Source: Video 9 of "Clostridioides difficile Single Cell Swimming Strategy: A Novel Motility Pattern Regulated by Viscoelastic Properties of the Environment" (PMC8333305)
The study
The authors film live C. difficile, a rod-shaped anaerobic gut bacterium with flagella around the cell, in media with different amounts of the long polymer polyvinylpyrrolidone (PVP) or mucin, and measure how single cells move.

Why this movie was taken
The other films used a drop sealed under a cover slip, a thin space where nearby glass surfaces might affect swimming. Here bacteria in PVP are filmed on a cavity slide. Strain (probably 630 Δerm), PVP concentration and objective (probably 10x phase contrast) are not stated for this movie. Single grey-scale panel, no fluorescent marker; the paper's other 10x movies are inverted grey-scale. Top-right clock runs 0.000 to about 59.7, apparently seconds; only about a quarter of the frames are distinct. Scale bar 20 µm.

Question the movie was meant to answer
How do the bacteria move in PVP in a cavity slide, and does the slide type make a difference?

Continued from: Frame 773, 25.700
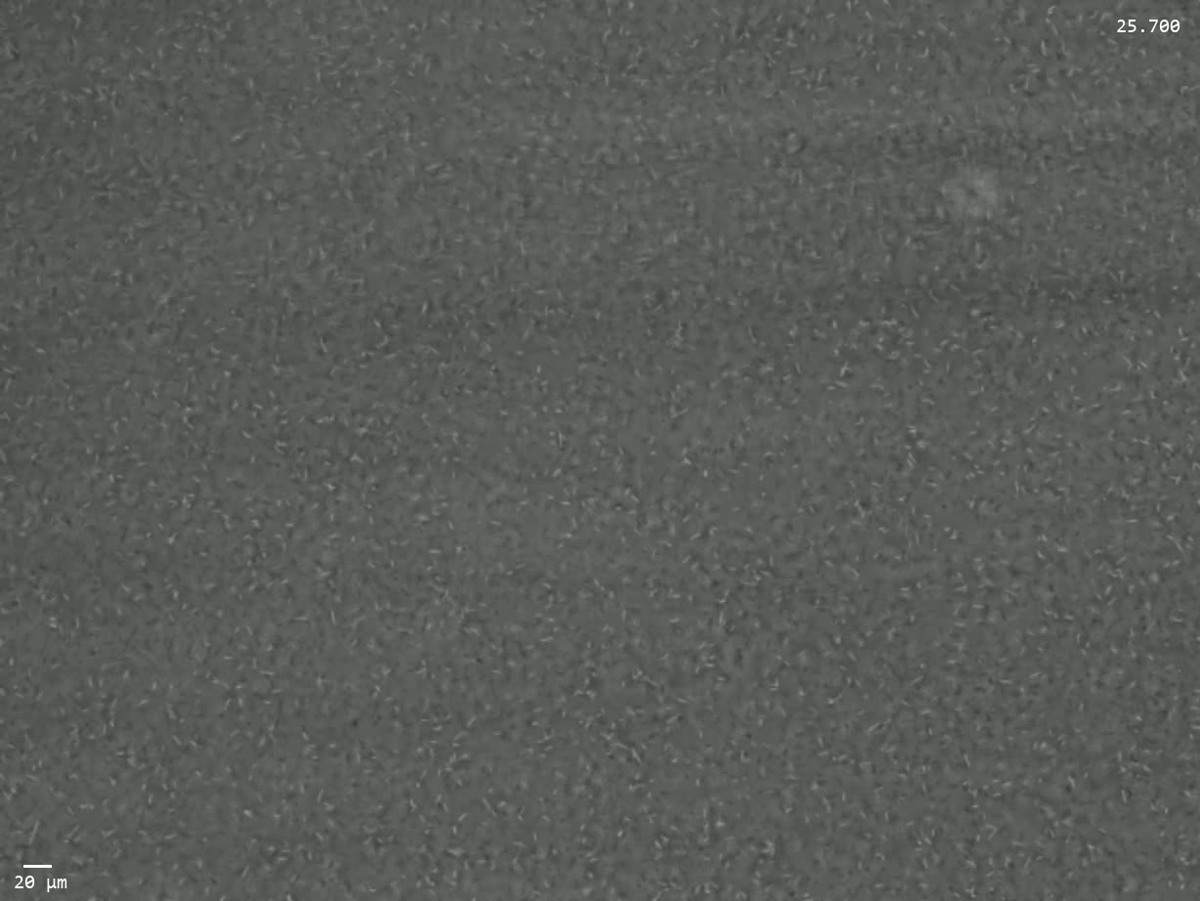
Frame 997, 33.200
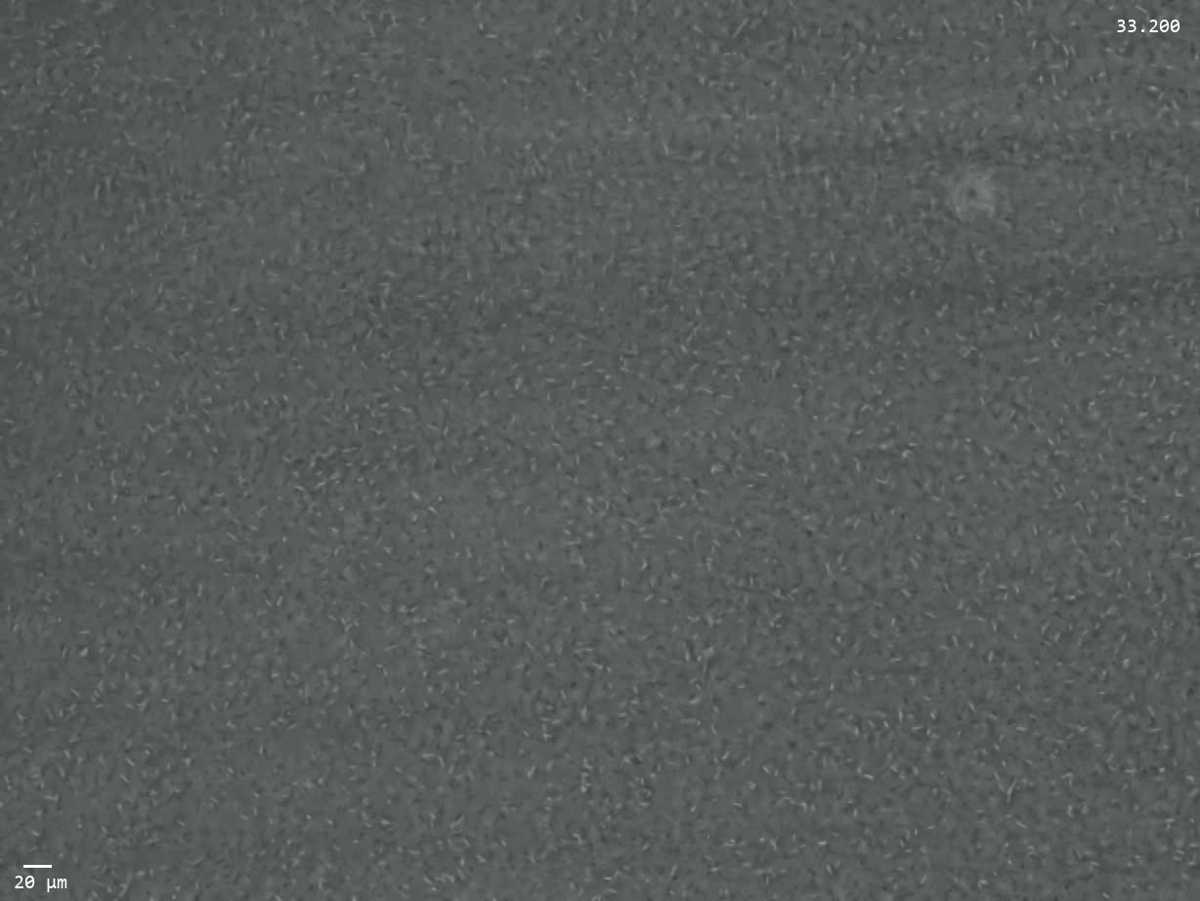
The cells keep redistributing without changing the population as a whole, and they do so by swimming. Over 7.5 s, the longest still and steadily focused stretch so far, short rods stay similarly dense, dispersed and mixed in orientation, and the shared slide has stopped. Many cells can be followed for 2 s or longer. Moving ones typically make about 4 µm/s, shifting almost three times as far along the body axis as across it, so flagellar thrust explains the redistribution far better than Brownian motion or flow.

Two styles are visible. Some cells run on in one direction, while nearly half of the moving cells followed beyond 2 s reverse at least once, sliding back along much the same line after segments of about 5 µm. A minority, about one in seven, stay within 2 µm for over 2 s. These cells could be non-motile, attached or held by the polymer. Cells that swim out of the thin focal layer are lost, so the sample probably under-represents fast runs.

The even density gives no sign of settling, gathering or chemotactic migration, though seconds may be too short to show these.

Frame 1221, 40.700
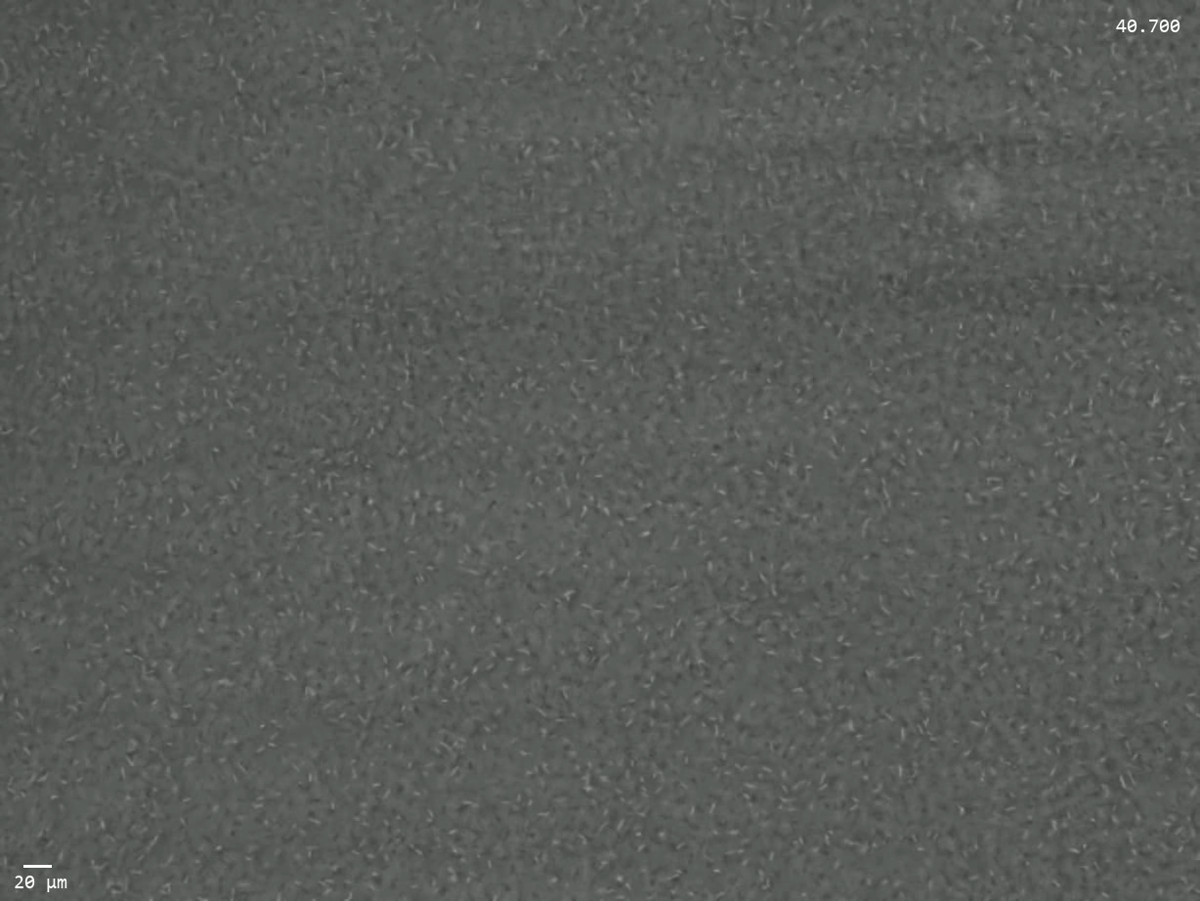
The population stays in the same steady state, its cells still swimming back and forth or onward along their own axes. Moving cells still make about 4 µm/s, and those that reverse do so about once every five seconds on average, so there is no measurable slowdown over about 15 s. The flagellar motors are therefore still powered in this anaerobe. In thin preparations with PVP and nutrients, *C. difficile* motility stayed stable for at least an hour (PMC10098170), so this is expected if the chamber is anoxic and fed.

Individual cells make the range clear: one rod travels tens of micrometres in about 3 s with little turning, another moves out and returns along the same line, and others stay in place for most of the 7.5 s. Short rods remain similarly dense, scattered and mixed in orientation. The lack of settling says little, since rods should sink only a few micrometres in this time.

Bright rods and dark dots persist side by side, which fits cells at several depths and mildly weakens the thin-sheet idea.

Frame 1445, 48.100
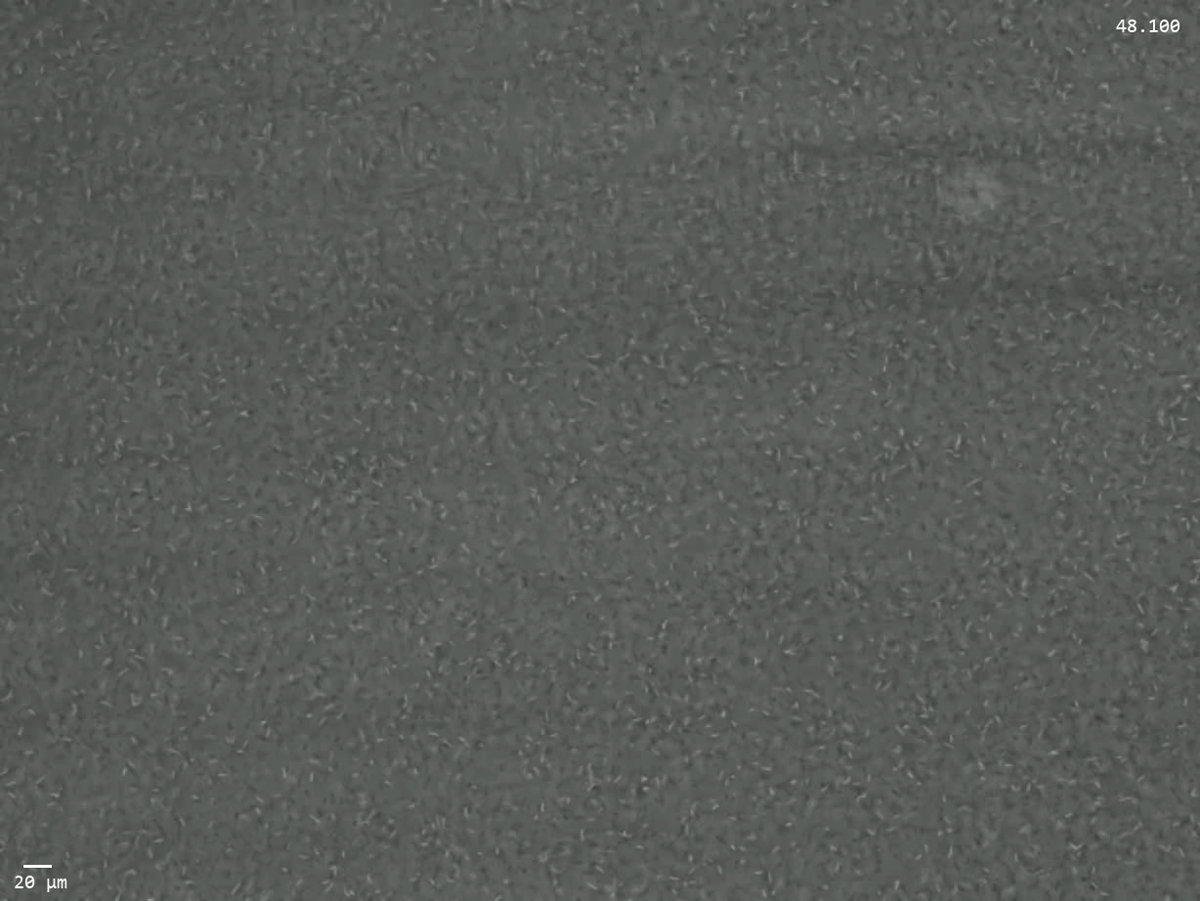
The population did not visibly change: its cells keep swimming independently, now for about 22 s at an undiminished 4 µm/s or so. About half of the moving cells that can be followed beyond 2 s reverse at least once, the rest run on or wander, and about one in six hardly moves. Short rods stay similarly dense and randomly oriented, with bright rods and dark dots still intermingled. Each rod moves along its own axis and the field as a whole stays still, so there is no common current.

The continued lack of swirls or shared alignment suggests that neighbours are not coupled strongly enough to move together. In other peritrichous swimmers, such as *Bacillus subtilis*, swirling appears in much more crowded suspensions, so these cells are probably too far apart for it. Reversal by sliding back along the same line, rather than by turning the body round, suggests that the flagella change their direction of push. Flagella are not visible, however, so the mechanism remains a guess.

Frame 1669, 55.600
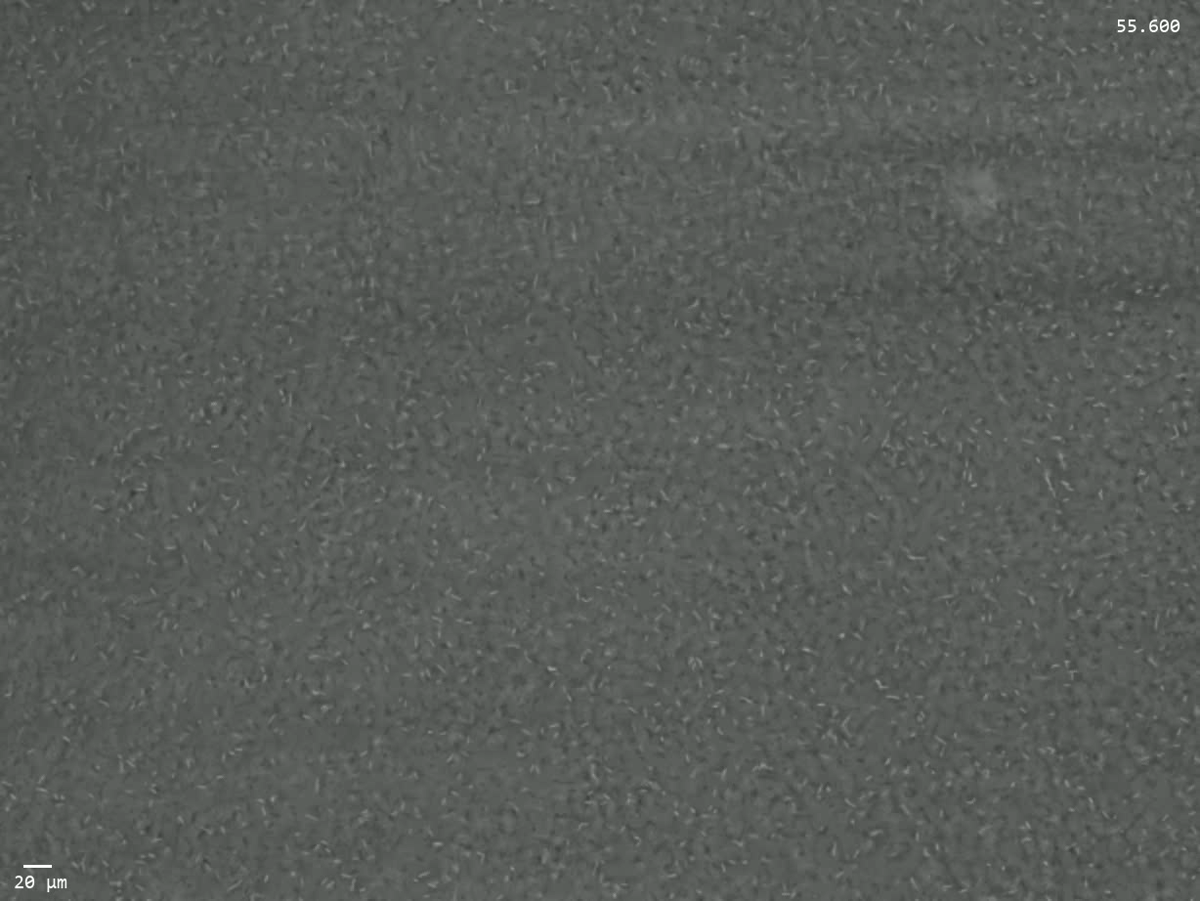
The population did not visibly change. Its cells keep swimming independently, now for about 30 s, with short rods similarly dense, randomly oriented and still mixed with dark dots, and with the same typical speed and share of reversals.

A minority of cells does stay put. Beyond any fixed pattern in the optics, roughly a fifth of the image pattern is still in place after 2 s and about a tenth after 6 s, and about one in eight of the cells followed beyond 2 s remains within 2 µm, some for more than 4 s. These cells may be attached to glass, caged by the polymer or simply non-motile; the movie cannot say which. Cells that stay still and sharp are the easiest to follow, so their true share is probably smaller.

Most of the layer is therefore motile but not all of it, and attachment to a surface cannot be ruled out. Nor can swimming along a nearby surface, since the focal plane's distance from the glass is unknown.

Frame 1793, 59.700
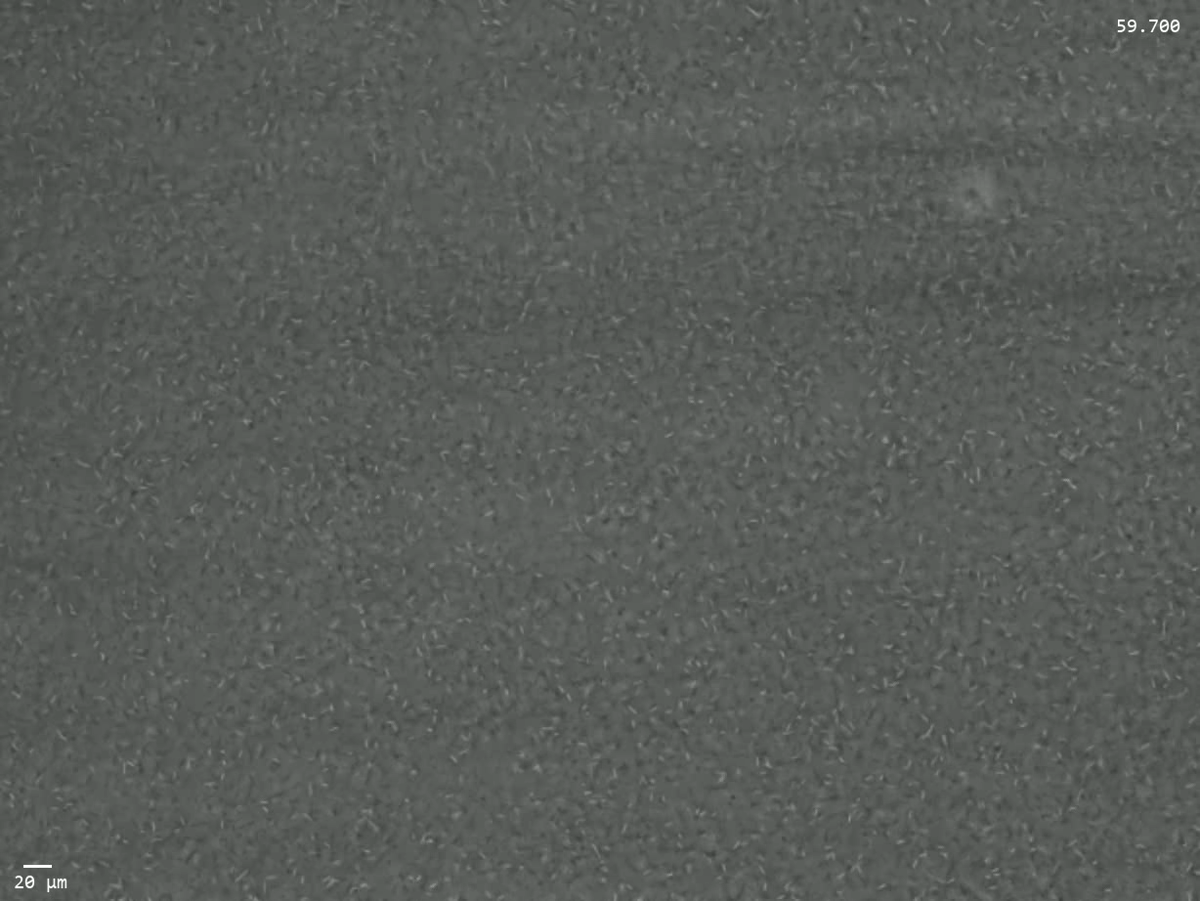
The population did not visibly change. Its cells keep swimming independently to the end, about 35 s after they came back into focus. Short rods remain evenly scattered and randomly oriented among dark dots. Moving cells still make about 3.5 µm/s, hardly less than before, and more than four in ten of those followed beyond 2 s reverse at least once; nearly a fifth of the followed cells hardly move.

This is modest for the species: with nutrients in 3.6% PVP under a cover slip, median speeds of 12–13 µm/s have been reported (PMC10098170). The polymer concentration here is not stated, and crowding, defocus and the loss of fast cells from the thin focal layer could all lower the figure.

Overall, the movie shows sustained, uncoordinated swimming along the rod axis in PVP, a mixture of onward runs and back-and-forth movement, with no obvious settling or clumping and with a minority of nearly still cells. The cavity slide therefore does not abolish either style. Whether nearby glass changes speed or reversal rate needs the same tracking at the same PVP concentration in both chambers.

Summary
*C. difficile* swims with flagella spread over the cell body. In peritrichous bacteria generally, rotary motors turn these helical filaments to push the rod, and thrust must be continuous because drag stops a cell almost at once. PVP raises that drag, and may also change how well flagella grip the fluid.

At 0 s the cells are dense, dispersed and randomly oriented. Between about 8 and 16 s, and again at 21–24 s, they fade and return across hundreds of micrometres too fast for swimming, most likely because focus moves through a tilted, cell-rich layer. From about 7 to 26 s the field also slides, at up to a few µm/s. In the still, steadily focused views (0.4–7 s, then 26–59.7 s), many cells can be followed. Moving cells make about 4 µm/s, the fastest tenth about 8 µm/s, and over 0.8 s they shift almost three times as far along the body axis as across it. Nearly half of those followed beyond 2 s reverse along their path, after segments of about 5 µm; others run on. About one followed cell in seven hardly moves. This is flagellar swimming, not Brownian motion or flow. It shows no slowdown clear enough to call, and no swirling, settling or lasting clump.

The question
The movie answers the first part and only partly the second. Cells in PVP on a cavity slide swim independently, mixing onward runs with back-and-forth movement. The best evidence is the tracked motion at 0.4–7 s and 26–59.7 s; turnover at 16.4–25.7 s is weaker because the sample was sliding.

Followed in the same way, cells in the study's cover-slip films show no swimming above 4 µm/s at 0.4% PVP or without PVP. They move at about 3 µm/s with frequent reversals at 0.8%, about 7 µm/s with runs and reversals at 1.8%, and about 10 µm/s with hardly any reversal at 3.2%. The cavity-slide cells fall among the intermediate films, so swimming with reversals is not peculiar to the thin chamber. A difference in speed cannot be tested, because the PVP concentration is not stated here, focus and crowding differ, and these cells may themselves lie near a surface.

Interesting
1. Cells form a layer with a sheet of flat-lying swimmers on one side. A zone of long rods crosses at 8.3–9 s and 14.2–15.4 s, and its cells still move about 2.3 µm in 0.4 s along their axes; no such zone passes at 21–24 s, so focus probably left on the other side. Swimmers may gather at glass or an interface, and the cavity may not remove surface effects. Confidence is moderate for the sheet and low for its cause. Calibrated z-stacks of motile and flagella-less cells would test this.

2. Reversals are common in this chamber (0.4–7 s, 26–59.7 s), about one per five seconds per moving cell. Cells slide back along much the same line, perhaps by switching motor direction and re-forming the flagellar bundle at the other end. Confidence is moderate for the reversals and low for the mechanism. High-speed imaging of labelled flagella, across PVP concentrations, would show it. The brief holds of 0.2–0.5 s seen at 16.4–20.4 s match the compression refresh and are not good evidence of pauses.

3. About one followed cell in seven stays within 2 µm for over 2 s, some for most of a 7.5 s stretch. They could be non-motile, attached or caged by polymer. Confidence that some cells stay still is moderate, but their share is uncertain because still cells are easiest to follow. Tracking beside a flagella-less strain, at known distances from the glass, would separate these.

